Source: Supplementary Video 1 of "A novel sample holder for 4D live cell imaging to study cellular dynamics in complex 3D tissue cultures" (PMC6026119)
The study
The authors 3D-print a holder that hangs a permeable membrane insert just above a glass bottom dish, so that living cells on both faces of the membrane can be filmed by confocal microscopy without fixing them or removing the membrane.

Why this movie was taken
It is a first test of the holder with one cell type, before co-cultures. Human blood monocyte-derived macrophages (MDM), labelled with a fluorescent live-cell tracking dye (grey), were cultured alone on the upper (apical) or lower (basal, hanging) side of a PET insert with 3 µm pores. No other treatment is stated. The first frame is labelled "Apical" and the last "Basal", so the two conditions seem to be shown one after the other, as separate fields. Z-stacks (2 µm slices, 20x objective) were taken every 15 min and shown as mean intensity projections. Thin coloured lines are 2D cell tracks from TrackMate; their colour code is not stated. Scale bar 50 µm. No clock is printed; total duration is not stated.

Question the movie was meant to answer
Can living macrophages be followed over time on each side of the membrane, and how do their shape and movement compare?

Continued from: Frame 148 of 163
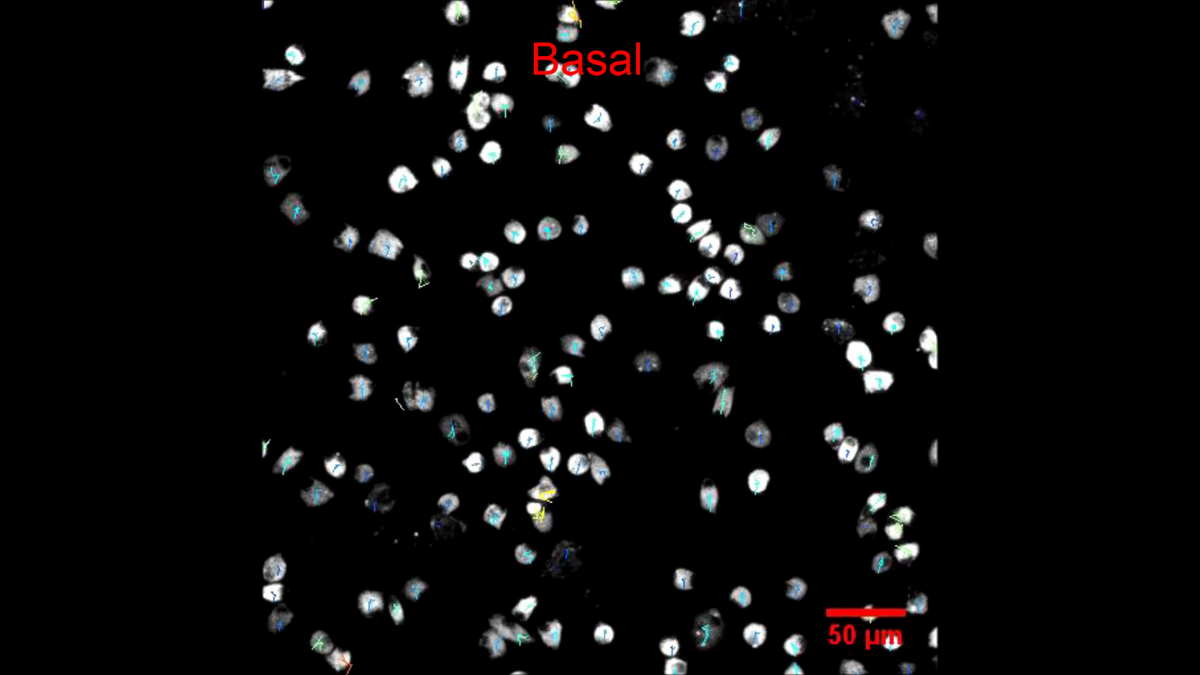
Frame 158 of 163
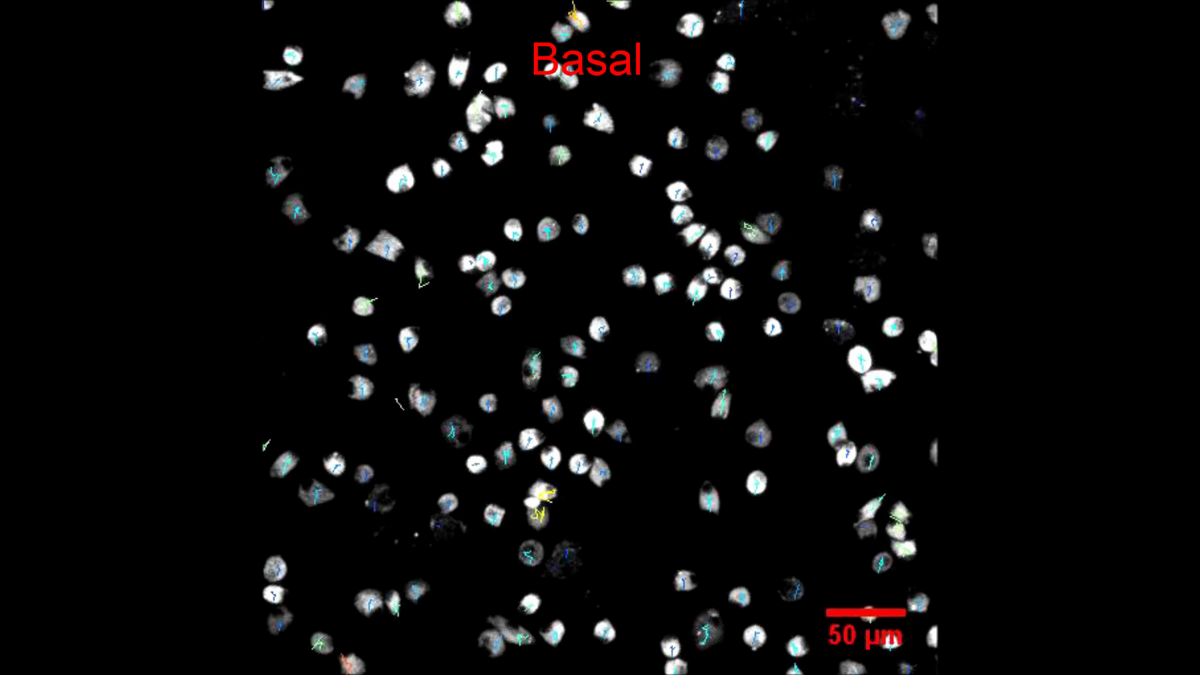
The hanging macrophages remain attached, and a motile minority keeps swapping contacts within this single 15 min step. Near the top, one moves about 8 µm around its neighbour, and at the lower left corner another pulls about 8 µm away from the cell it touched. Right of centre, a cell leaves the cluster edge by 4–5 µm toward an isolated macrophage, which it had already been reaching toward. This fits protrusion on one side with adhesion release on the other.

Shape remains reversible: a bright elongated cell near the bottom rounds up, while one in the right-hand cluster becomes pointed. The macrophage in the lower centre that had begun to dim becomes a broad ring, about 30% larger in area but with roughly a quarter less total signal, so flattening alone may not explain it.

Another, lower right, stays in place but abruptly becomes a dim, ragged shell, losing about 70% of its signal while a typical cell loses about 4%. Its outline does not widen, which argues against flattening and for dye loss through a damaged membrane; partial detachment out of the imaged depth remains possible, and no death marker was used.

The two upper-left lobes blend again into one granular body, which favours shifting overlap over division.

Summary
Human macrophages adhere to the membrane, push out actin-driven protrusions and retract them by actomyosin contraction; those molecules are inferred, as only a tracking dye was imaged. On the apical face (frames 1–101), most cells stay rounded and shift only 1–3 µm between the frames I compared, partly by shared drift. A motile minority cycles between spreading, crawling and rounding. The near-top cell moves about 12 µm by frame 61, and cells at upper right and in the left cluster travel at least that far by frame 101. Contacts form and tighten, as when two upper-right cells meet by frame 81.

By frame 108 the movie shows a separate basal population. The hanging macrophages are more often angular, pointed or ragged. Nearly all remain attached through frame 158, while a minority moves 8–15 µm and swaps neighbours; one may run about 20 µm and return by frame 128. Their shapes also reverse, so protrusion rarely becomes lasting polarity on either face.

Each image is held for about ten frames. With the stated 15 min spacing, and if no time points were skipped, the apical part spans 2.5 h (11 time points) and the basal part 1.25 h (6).

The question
The movie answers the first half clearly: individual living macrophages can be followed on the apical face (frames 1–101) and the basal face (frames 108–158), with active reshaping and rearrangement on both.

It answers the comparison only partly. Isolated basal cells are more often clearly elongated (about 30% against 10%; compare frames 101 and 108). Edges look about equally sharp on both faces, but the gap shrinks when each outline is scaled to the cell's own brightness, so dim thin edges and uneven dye contribute. Drift-corrected speed does not differ detectably: a typical cell shifts about 1.1–1.2 µm per 15 min on either face. The fields show different cells over different durations, with no visible replicates. A firm comparison needs several inserts and a membrane marker to define outlines.

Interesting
Movement often ends or begins at a neighbour: apical pairs close by frames 41–81, and basal cells swap partners by frame 158. Adhesion or short-range attraction could cause this, but so could crowding. Confidence is low to moderate. Compare encounters with randomised tracks, then vary density or block chemokine receptors or integrins.

One basal macrophage loses about 70% of its signal between frames 148 and 158 without spreading, another becomes a dim ring, and granular material persists at upper right. Both cells far exceed the slow general dimming (about 5% per step). The shell fits membrane damage; in other work, mouse macrophages dying by pyroptosis stayed attached until their membranes failed (PMC6294780), so a dying cell need not fall off. I am confident of the abrupt loss, moderately of damage in the shell, and unsure about the ring and granules. Add a membrane dye and a death marker, and examine the full z-stacks.

A few apical macrophages appear where none stood at frame 1, for example in the lower right by frame 21. One near the bottom appears, shifts about 8 µm by frame 21 and then hardly moves, as a settling cell would. They could also have entered the imaged depth or, less likely, crossed the 3 µm pores. Confidence in crossing is very low. Label the two faces differently, image through the membrane and use non-porous controls.

